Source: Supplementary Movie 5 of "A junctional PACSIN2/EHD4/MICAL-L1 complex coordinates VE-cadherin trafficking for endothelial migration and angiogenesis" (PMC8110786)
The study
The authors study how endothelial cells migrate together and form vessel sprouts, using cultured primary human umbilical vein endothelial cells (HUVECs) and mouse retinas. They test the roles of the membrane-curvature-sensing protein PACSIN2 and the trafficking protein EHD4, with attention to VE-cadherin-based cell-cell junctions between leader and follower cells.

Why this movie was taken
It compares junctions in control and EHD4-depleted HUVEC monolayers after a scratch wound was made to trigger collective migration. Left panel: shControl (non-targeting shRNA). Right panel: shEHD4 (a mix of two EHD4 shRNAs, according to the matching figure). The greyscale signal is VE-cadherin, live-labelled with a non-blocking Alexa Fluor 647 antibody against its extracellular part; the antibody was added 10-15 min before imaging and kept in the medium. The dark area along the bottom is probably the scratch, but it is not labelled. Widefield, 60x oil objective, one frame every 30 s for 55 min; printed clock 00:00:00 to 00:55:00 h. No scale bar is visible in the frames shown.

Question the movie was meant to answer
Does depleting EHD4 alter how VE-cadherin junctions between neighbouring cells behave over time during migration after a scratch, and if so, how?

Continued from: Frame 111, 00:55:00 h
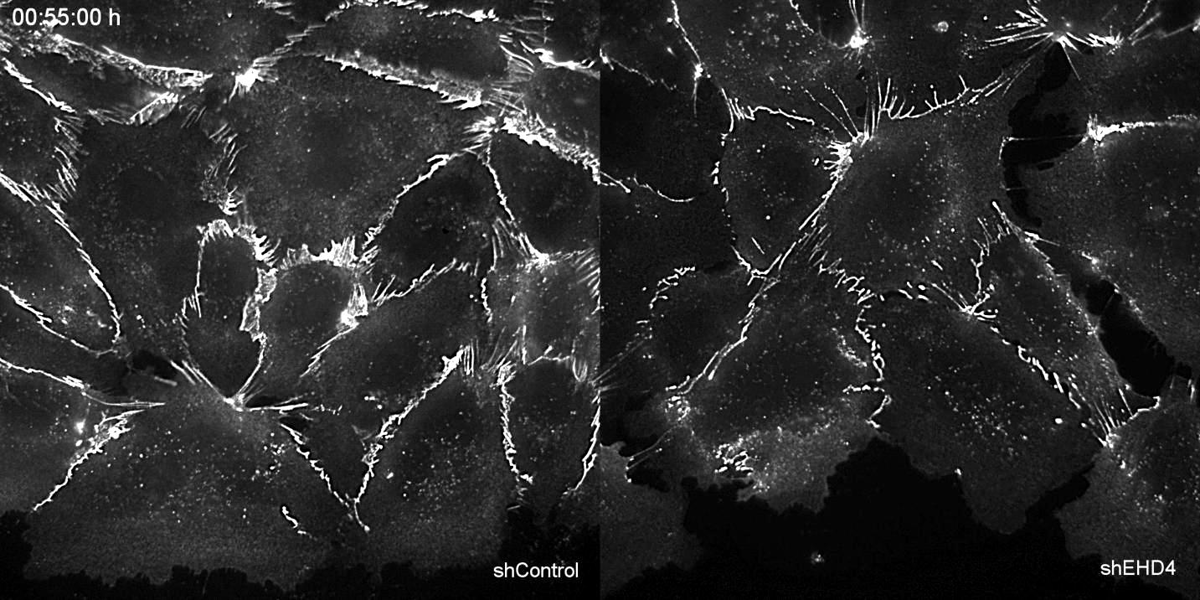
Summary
Endothelial cells migrate as a sheet because VE-cadherin, coupled to actin, binds neighbours together while junctions are dismantled and rebuilt under load. Control cells began with smooth, toothed and meshlike contacts (0:00). By 12:30 several smooth borders had become toothed or broadened, probably through perpendicular pulling and cell overlap. From 33:30 the left front cell drew its rear border and followers toward the probable scratch. A pocket opened at its rear corner by 40:30 and partly shrank by 55:00, while teeth converged on a VE-cadherin-rich attachment at a small follower's tip.

EHD4-depleted cells already had gaps at 0:00. In the long separation near the right side, the lowest opening grew until 12:30, was about four-fifths covered by lamella at 26:30, doubled between 33:30 and 40:30 and ended larger than it began; other openings persisted above it. No new continuous VE-cadherin seam formed there. A smaller pocket at an upper vertex did reseal with a VE-cadherin line by 12:30, then reappeared dimly by 33:30. Fans of VE-cadherin teeth formed early at two vertices and were still present at 55:00, one roughly doubling in length after 5:30. One front cell pulled off its neighbour after about 51 min.

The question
Partly. In these fields, EHD4-depleted junctions remodel but turn over and hold less well: some fans of teeth lengthen for most of the hour, and gaps are larger, last longer and reopen after lamella covers them (12:30, 26:30, 40:30, 55:00). Control junctions also become strongly toothed, with one fan lasting well over half an hour, and yield locally behind the leader (40:30-55:00), but long teeth there shorten late on. Neither serration nor gap opening is unique to depletion; extent and persistence differ, and a count of teeth across the two fields did not separate them. Another recording from the study, with VE-cadherin-GFP, likewise shows long teeth lasting an hour in depleted cells beside shorter control combs. This fits EHD4 supporting turnover of unevenly pulled junctions. The largest gap predates recording, there is one field per condition, and density or contractility may differ. VE-cadherin label alone cannot show whether internalisation, recycling or excess pulling is responsible.

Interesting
First, lamella covers the large depleted gaps without leaving a new VE-cadherin seam, although one small pocket did regain a line for a time. In other endothelial cells such lamellipodia leave VE-cadherin plaques as new adhesion sites (PMC5738342), so EHD4 may help make that step reliable. Moderately sure of the observation, unsure of the cause. Image membrane, actin and tagged VE-cadherin during closure, with EHD4 rescue; include newly delivered VE-cadherin, which antibody labelling might under-report.

Second, wide meshlike bands recur between control cells but are scarce in the depleted field. They may be overlap zones that act as an adhesion reserve when neighbours slide. Low confidence: cell density could explain it, and overall control signal rises by about 85% during the recording while the depleted signal barely changes, which could exaggerate band width. Quantify bands across density- and label-matched fields and confirm overlap with mosaic membrane labels.

Third, teeth behind the control leader converge into one compact attachment on a small follower as neighbouring contacts yield. Load may concentrate there and recruit reinforcement. The convergence is clear, but the force is inferred from one event. Test with a VE-cadherin tension sensor, vinculin and PACSIN2 imaging, and laser ablation of the attachment.

